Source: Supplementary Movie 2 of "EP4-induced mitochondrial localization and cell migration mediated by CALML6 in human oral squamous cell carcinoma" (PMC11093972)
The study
The authors stimulate or overexpress EP4 in cultured oral cancer cells and examine calcium signalling, mitochondria and cell behaviour.

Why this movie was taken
It appears to be the cell tracking assay in the human oral cancer line HSC-3. Left panel: control (CTRL). Right panel: EP4 agonist (ONO compound, 1 µM in all experiments). The images are bright-field with no fluorescent marker, of cells seeded sparsely in 24-well plates. For this assay the methods state one image every 10 min for 5 h; no clock or scale bar is visible in the frames shown, so the timing of this file is not confirmed.

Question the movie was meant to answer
How do individual cells move over time with and without the EP4 agonist, and does their movement differ between the two panels?

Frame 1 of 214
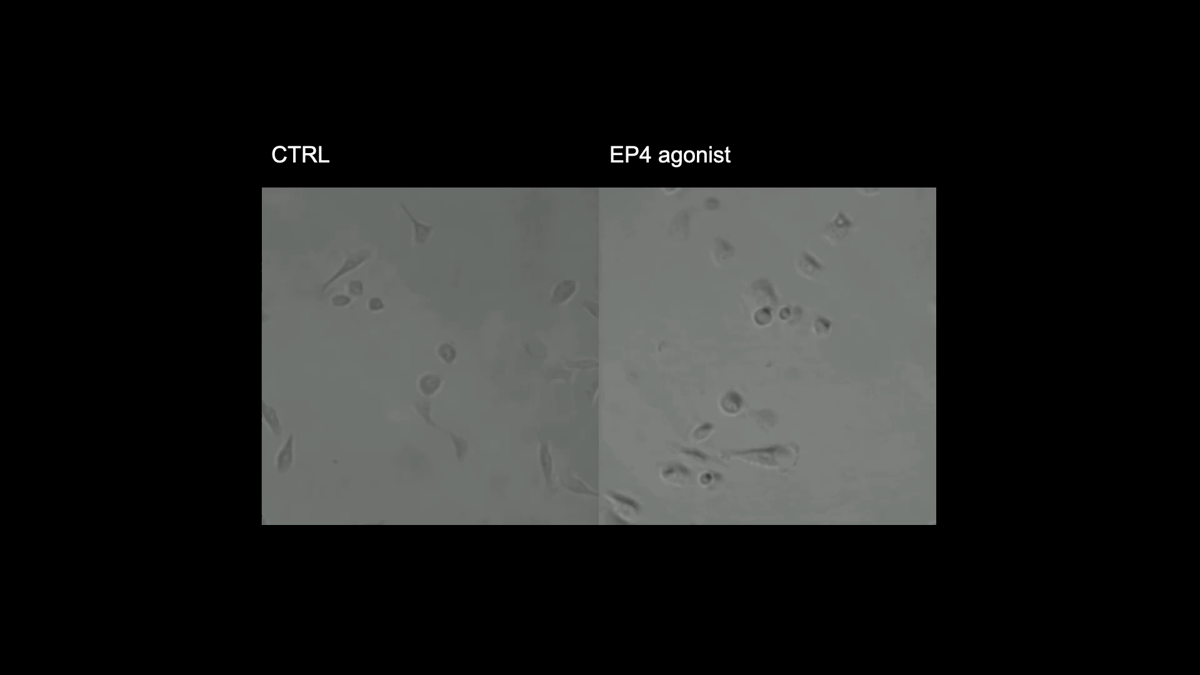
These are HSC-3 oral carcinoma cells crawling singly on plastic, with few neighbours to hold or steer them. Such a cell moves by polymerising actin behind a broad front, gripping the substrate through integrin adhesions, and using myosin contraction to pull up its rear. EP4 is a receptor for prostaglandin E2. In other work it couples mainly to Gs, raising cAMP, and it has also been tied to calcium entry and migration in oral cancer cells. The agonist bypasses prostaglandin production and activates EP4 directly, so the comparison asks whether that signal alone makes individual cells travel farther or faster.

Both populations start out mixed. Several control cells are spindle-shaped, with long tapering processes, while others are compact and round. Among the agonist-treated cells, one large wedge-shaped cell already looks polarised: its wide, irregular edge is probably a lamellipodium, and its drawn-out opposite end a tail, which predicts travel toward the wide edge. Many of its neighbours are round and refractile, so they are weakly spread; they could be still attaching, preparing to divide or dying, and shape alone cannot say which. The panels therefore differ in cell shape before any movement is seen, and that difference cannot yet be credited to EP4.

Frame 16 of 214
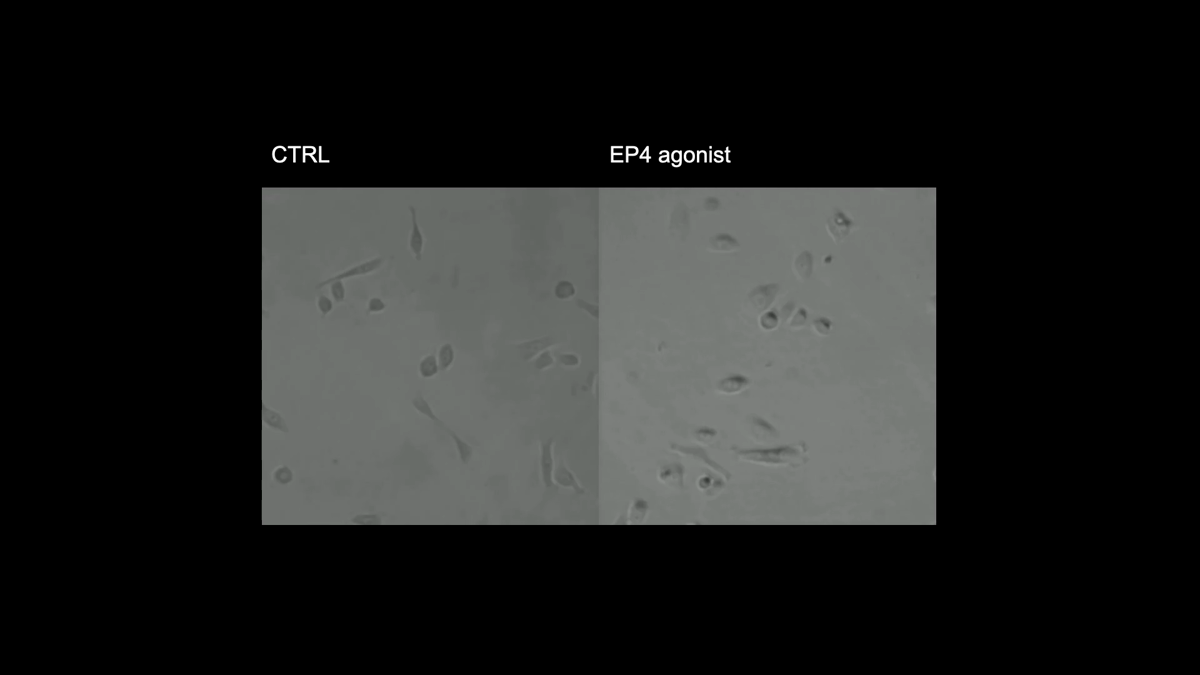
Cells in both panels are remodelling their shape and grip on the plastic, with modest travel so far. With agonist, the large wedge-shaped cell moves toward its wide edge as predicted: its tail tip draws in while the front advances slightly and the body narrows, which suggests myosin pulling up the rear as old adhesions release. A round, refractile neighbour elongates into a flatter oval and shifts, so it was alive and probably re-spreading rather than dying. The thin cell beside the wedge stretches into a long, flattened spindle.

Control cells are just as plastic. A spindle near the lower left shortens into a round cell, and an oval cell near the right edge rounds up too; either could be entering mitosis or losing adhesion. The top cell turns from a triangle into a spindle, and two compact cells come together.

Only one new image separates this moment from the start, so whatever lay between is unseen and frame counts overstate how abrupt the changes were. No agonist effect on motility is clear yet.

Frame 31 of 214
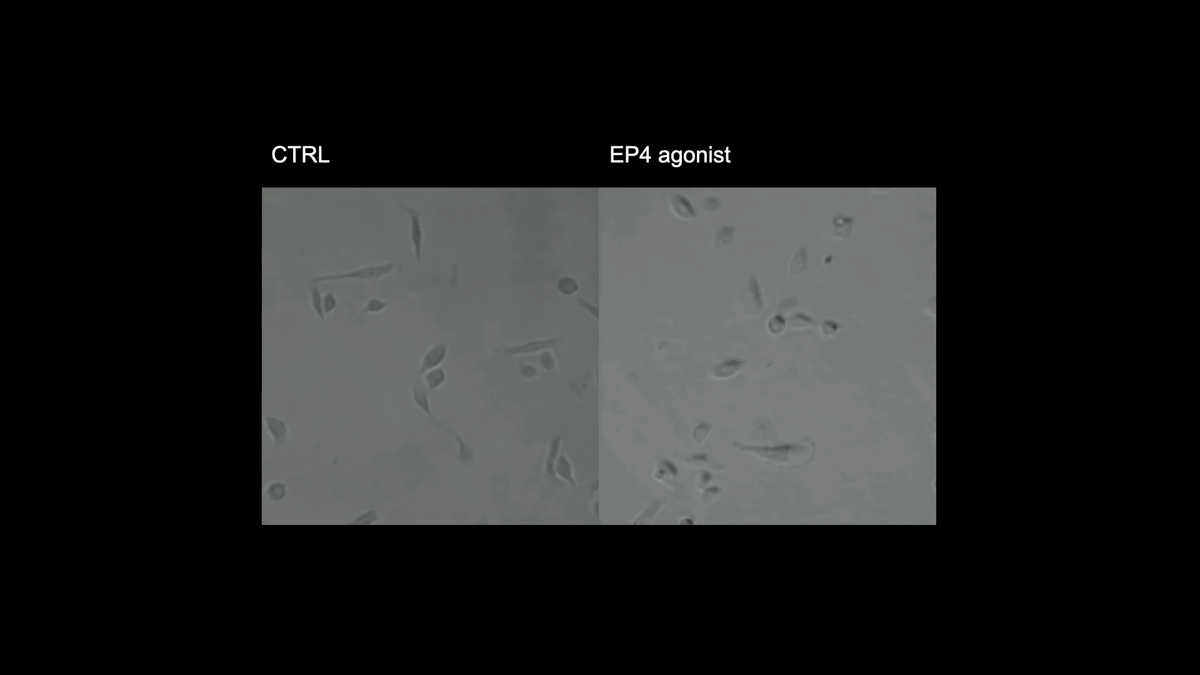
The agonist-treated wedge cell has switched from hauling in its rear to extending its front. Its wide end fans out with a ruffled margin, probably actin-driven lamellipodium, while the tail tip hardly moves, so its adhesions are presumably still holding. Protrusion and retraction thus alternate, which makes net travel slow. The thin spindle beside it has apparently collapsed into a compact body with a faint process, so its stretch was transient. A neighbour has flattened until it is barely visible, whereas a well-spread cell higher up has narrowed. The mid-field oval cell has moved about one cell width.

Control cells remodel similarly: the central pair pivots around its contact and now touches the upper end of the long dumbbell-shaped cell. That end has thickened and the connecting strand thinned, suggesting the cell body is shifting toward the pair, though two daughters joined by a bridge remain possible. The round control cell near the right edge stays undivided. Shape change still outpaces travel in both panels, with no clear EP4 effect.

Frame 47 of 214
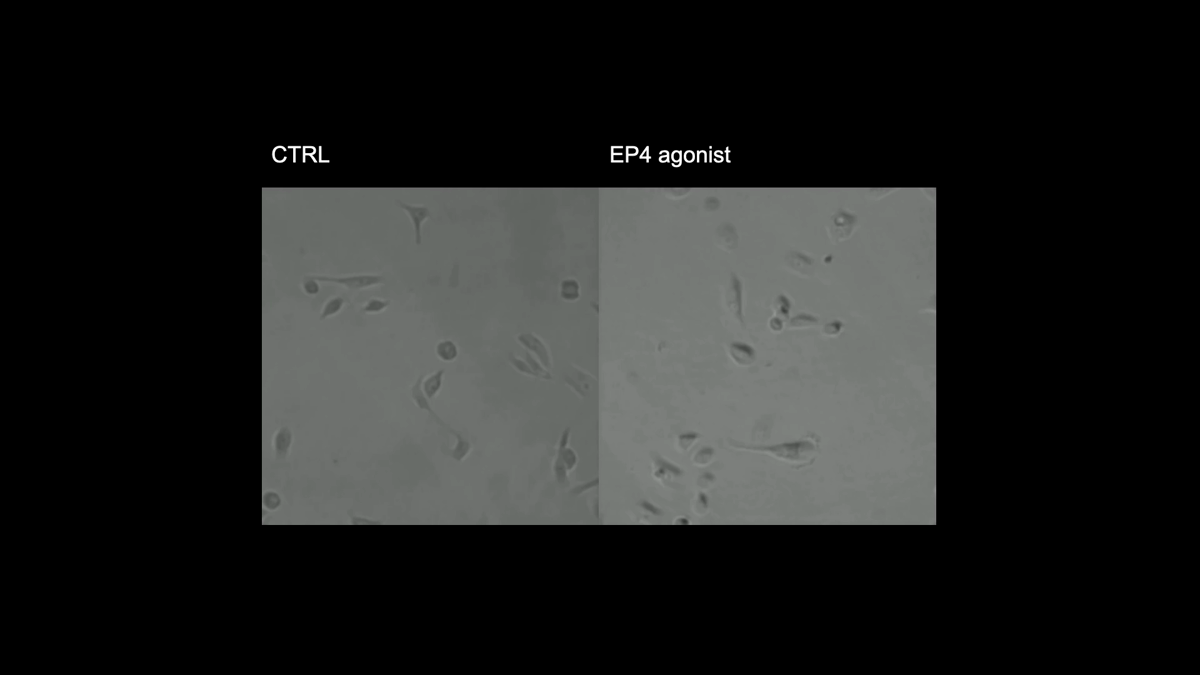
Cells are now probably dividing in both panels. In the control, the round cell near the right edge has become blocky with two dark bands separated by a paler middle, as expected in late anaphase or early cytokinesis, which favours mitosis over loss of adhesion for that cell. With agonist, the large, bright-rimmed round cell in the cluster gives way to a sphere about two thirds its diameter, with a second small body beside it, most likely two new daughters. The second one overlaps a flat neighbour that has contracted, so the pair looks two-lobed and a plain contraction is not yet excluded.

The upper member of the control central pair has also rounded and separated from its partner, perhaps entering mitosis. The lower end of the control dumbbell has spread into a fan while its upper end has thinned, which weakens my earlier idea that its body was shifting toward the pair.

The agonist-treated wedge cell moves its body forward behind a still-ruffled front. Its tail stretches into a thin strand, so traction at the front is probably outpacing release of the rear adhesions. The mid-field oval cell rounds up and shifts toward the spindle above, which lengthens toward it. Both populations are moving, with no clear EP4 difference.

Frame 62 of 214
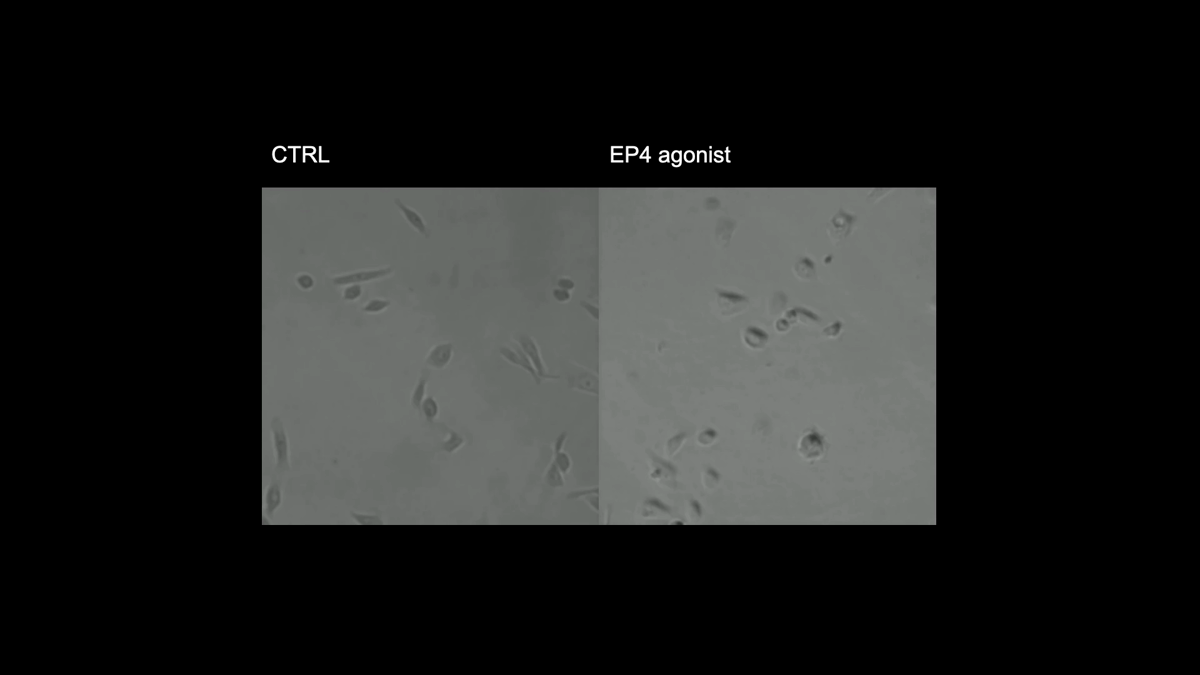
The agonist-treated wedge cell has lost its front-rear polarity: its long tail is gone, and the body has rounded up near its former front with a rough, refractile margin. The rear adhesions probably gave way and myosin tension pulled the tail in, but the front let go too, so this is more than a crawling step. Mitotic rounding is possible, but interphase cells also round actively after partial loss of adhesion [PMC10165398]; division would settle it. The spindle above fans out into a broad, flat sheet, while the mid-field cell rounds further and moves toward the cluster. In that cluster the flat neighbour has spread out again as a separate cell, leaving two small round bodies where one large round cell had been, so division there is now well supported.

In the control, the blocky cell near the right edge is now two small, touching daughters, confirming mitosis. The cell that had rounded near the lower left has elongated without dividing, and so has the upper cell of the central trio, so rounding here often reverses. The dumbbell's strand is no longer clear and both ends persist as separate bodies, favouring two linked cells over one. The spindle near the upper left has withdrawn its process from its round neighbour.

Both populations remain motile, with no consistent EP4 difference.

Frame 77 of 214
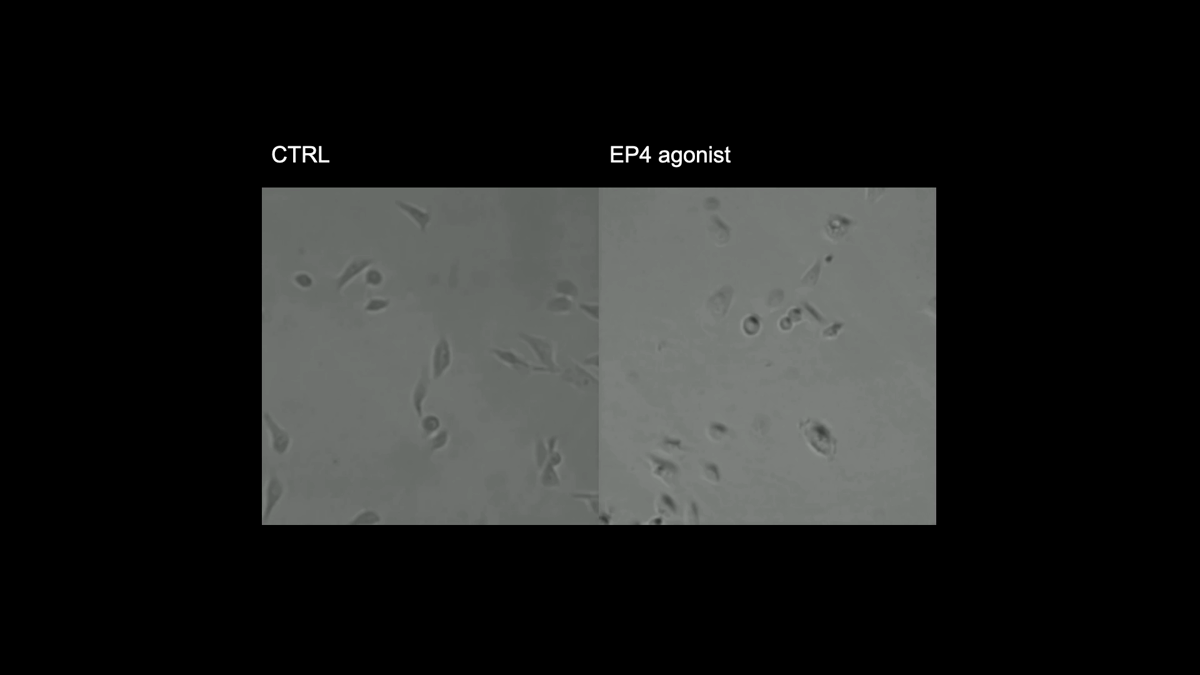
The control daughters are completing their return from mitosis: both flatten and broaden while staying close together, consistent with rebuilding integrin adhesions and spreading actin after cytokinesis. Below them, the paired spindles splay apart and one widens into a triangle. In the central trio, the upper cell lengthens, while the compact lower one rounds and moves down against its fan-shaped neighbour, which contracts. Near the upper left, the long cell shortens and pivots, and a compact neighbour seems to have moved around its end.

With agonist, the former wedge cell elongates again without dividing. Its rough margin now carries irregular projections at both ends, so it is probably re-adhering, although no clear front has returned; this weakens mitotic rounding. The mid-field cell becomes smaller in outline, round and bright-rimmed, suggesting looser adhesion or mitotic entry. The flat sheet above narrows into an oval, and a round cell higher up stretches into a spindle.

Both groups mix spreading and rounding, with no consistent EP4 effect on travel.

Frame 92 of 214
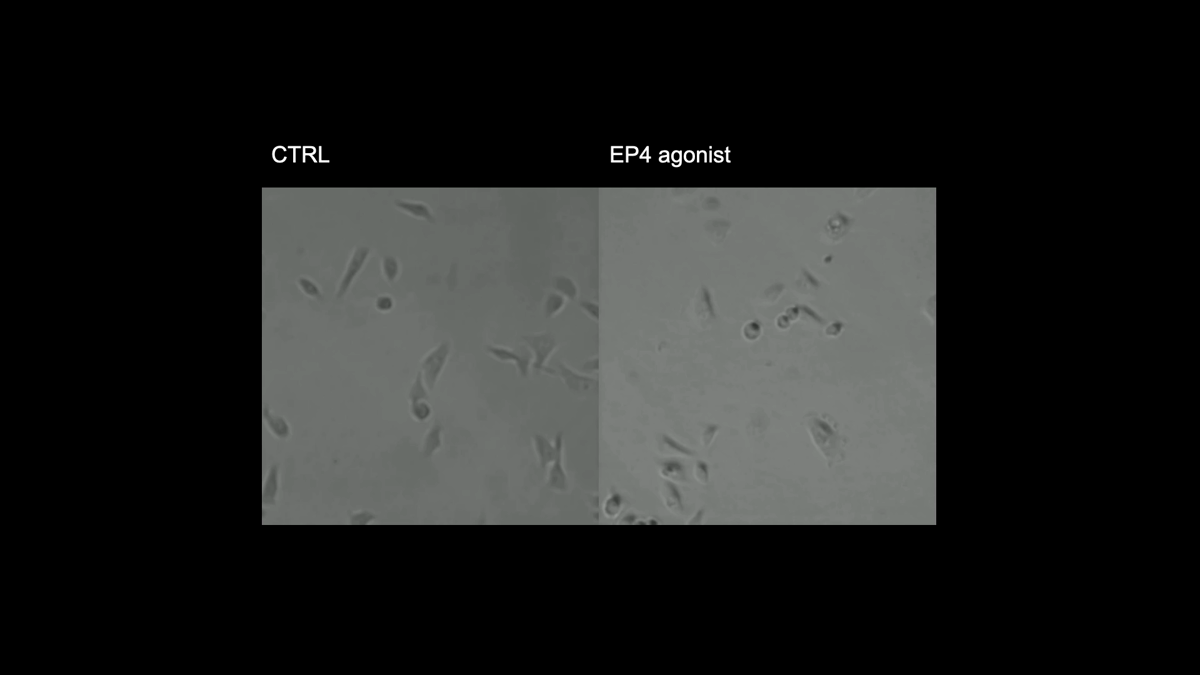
The agonist-treated former wedge cell is regaining polarity without having divided. Its compact, refractile body flattens into a triangle, with a broad, irregular margin at one end and a taper at the other. New integrin adhesions and actin protrusion probably drive this, and it further weakens mitotic rounding, though its body has barely travelled. The flat sheet narrows into a dense wedge, suggesting contraction, while the mid-field cell stays round, bright-rimmed and undivided, so loose adhesion and mitotic entry both remain possible. In the lower-left group, one small cell stretches into a spindle and its neighbours draw closer.

Control cells change partners. Near the upper left, the long cell straightens, its round neighbour moves away and elongates, and the compact cell below rounds up. In the centre, the round cell moves up against the spindle and separates from its fan-shaped neighbour, which lengthens, so this contact was transient. One mitotic daughter narrows to a teardrop, an early sign of polarisation.

Several control cells shift by about a cell width, giving no visible agonist advantage here.

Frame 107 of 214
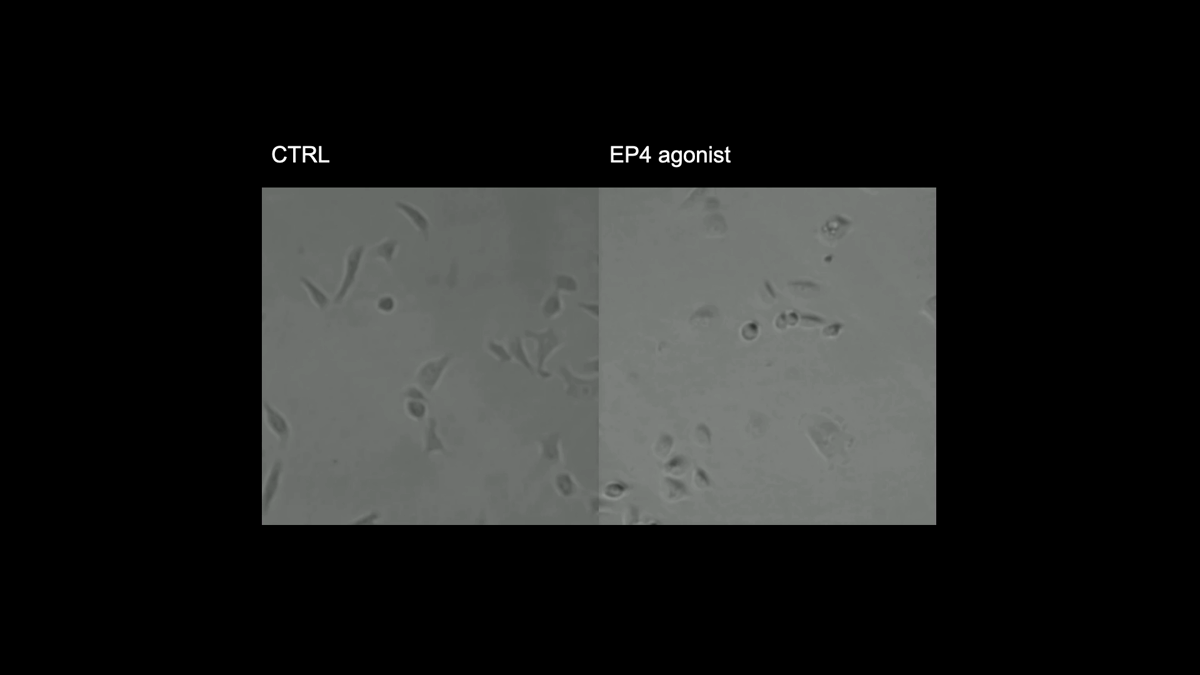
Spreading now dominates in several agonist-treated cells, but it carries them little distance. The former wedge cell flattens into a broad, pale triangle, probably as new adhesions and actin spread it over the plastic. Still undivided, it makes mitotic rounding unlikely as the cause of its earlier collapse. The dense wedge above relaxes into a low dome, so its contraction was reversible. The mid-field cell stays smooth, round and nearly stationary without dividing. That does not rule out mitosis, since the cluster cell that divided earlier was also round for three images before it split. Its two small daughters still touch, and one is beginning to turn oval. In the lower-left group, two tapered cells shorten into ovals.

Control cells combine remodelling with separation. Near the upper left, a rounded neighbour moves off and spreads into a triangle with processes, while another cell elongates toward the long cell's tip. The lower-right pair parts, one member rounding. The bent spindle below the mitotic daughters resolves into two cells; overlapping cells moving apart is likelier than division, since no rounding was seen.

The panels show no agonist advantage in travel.

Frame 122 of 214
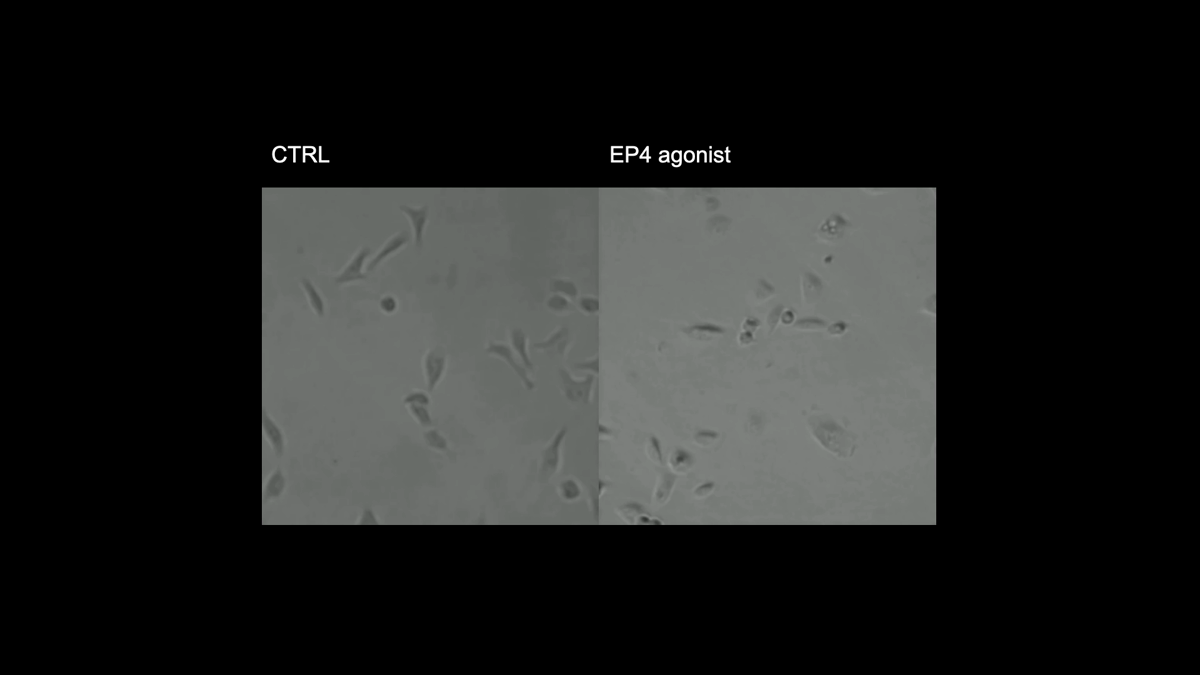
The round mid-field cell in the agonist panel has probably divided. Two small, refractile bodies now touch where it stood, while both daughters of the earlier cluster division are still present, so neither has simply moved in. Its long, smooth, nearly stationary rounding fits mitosis, although no chromosomes are visible and fragmentation cannot be excluded until the two bodies spread. Of the two earlier daughters in the cluster, one has flattened into a pale, tapered cell while its sister is still a bright sphere, so sisters can regain adhesion at different times.

Around them, the low dome draws out into a dense spindle with fine tips, and two slender cells above broaden into pale triangles. The former wedge cell stays broadly spread with a ragged edge as its taper rounds off, again with little displacement.

In the control, the compact central cell stretches without dividing as its fan-shaped neighbour shortens, and a triangular cell near the upper left lengthens between two neighbours. One mitotic daughter rounds out from its teardrop, so its early polarity was not sustained. There is still no clear agonist gain in travel.

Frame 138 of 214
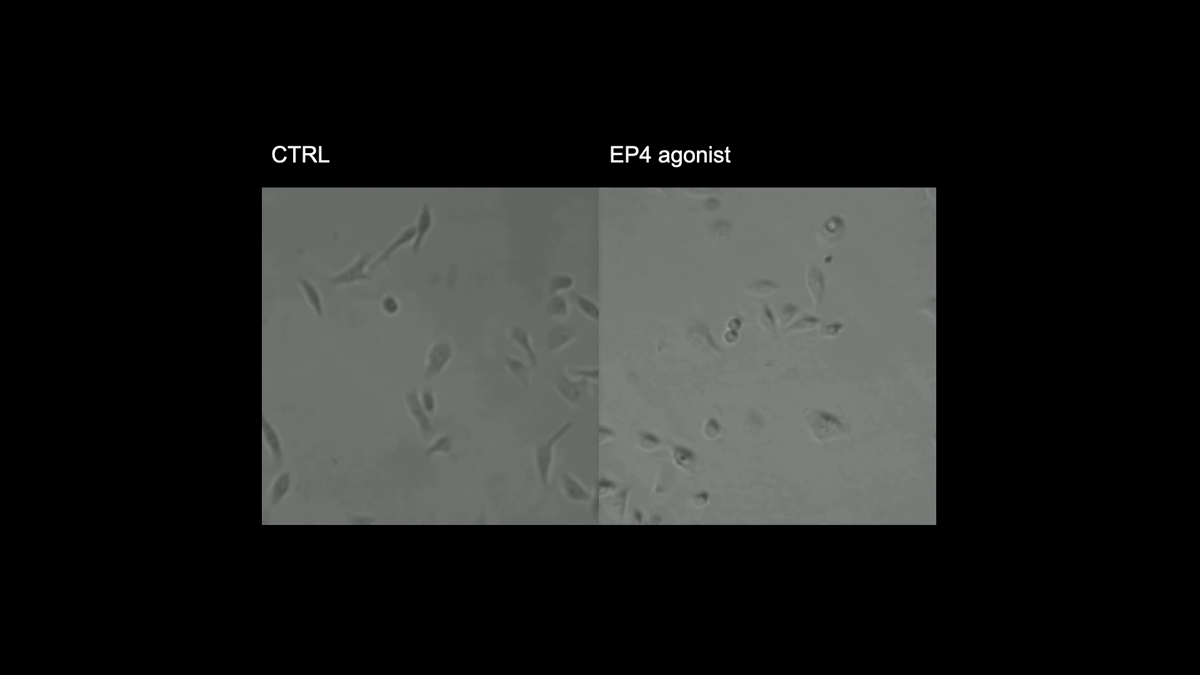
The probable mid-field daughters in the agonist panel remain rounded. They are now two smooth, similar-sized, bright-rimmed spheres in contact, which fits division better than fragmentation. They have shifted together by about one sphere's diameter and have not yet spread, so the final test is pending; with only one image since they split, this does not show delayed spreading. In the adjoining cluster, the remaining round daughter of the earlier division flattens into a small triangle, so both of those daughters have now re-adhered, presumably by rebuilding integrin contacts and spreading actin. They had stayed rounded for several images after splitting, longer than the control daughters did. The dense spindle nearby flattens into a pale fan with a curved tail, suggesting renewed actin protrusion at one end. The former wedge cell shrinks and moves slightly upward, while several lower-left cells become rounder.

In the control, the round lower-right cell re-spreads into a teardrop without dividing, and the upper-left cells join tip to tip in a chain. Below the central teardrop, a cell once capping its neighbour now lies alongside it. Most cells again travel less than a cell width in both panels, with no visible EP4 advantage.

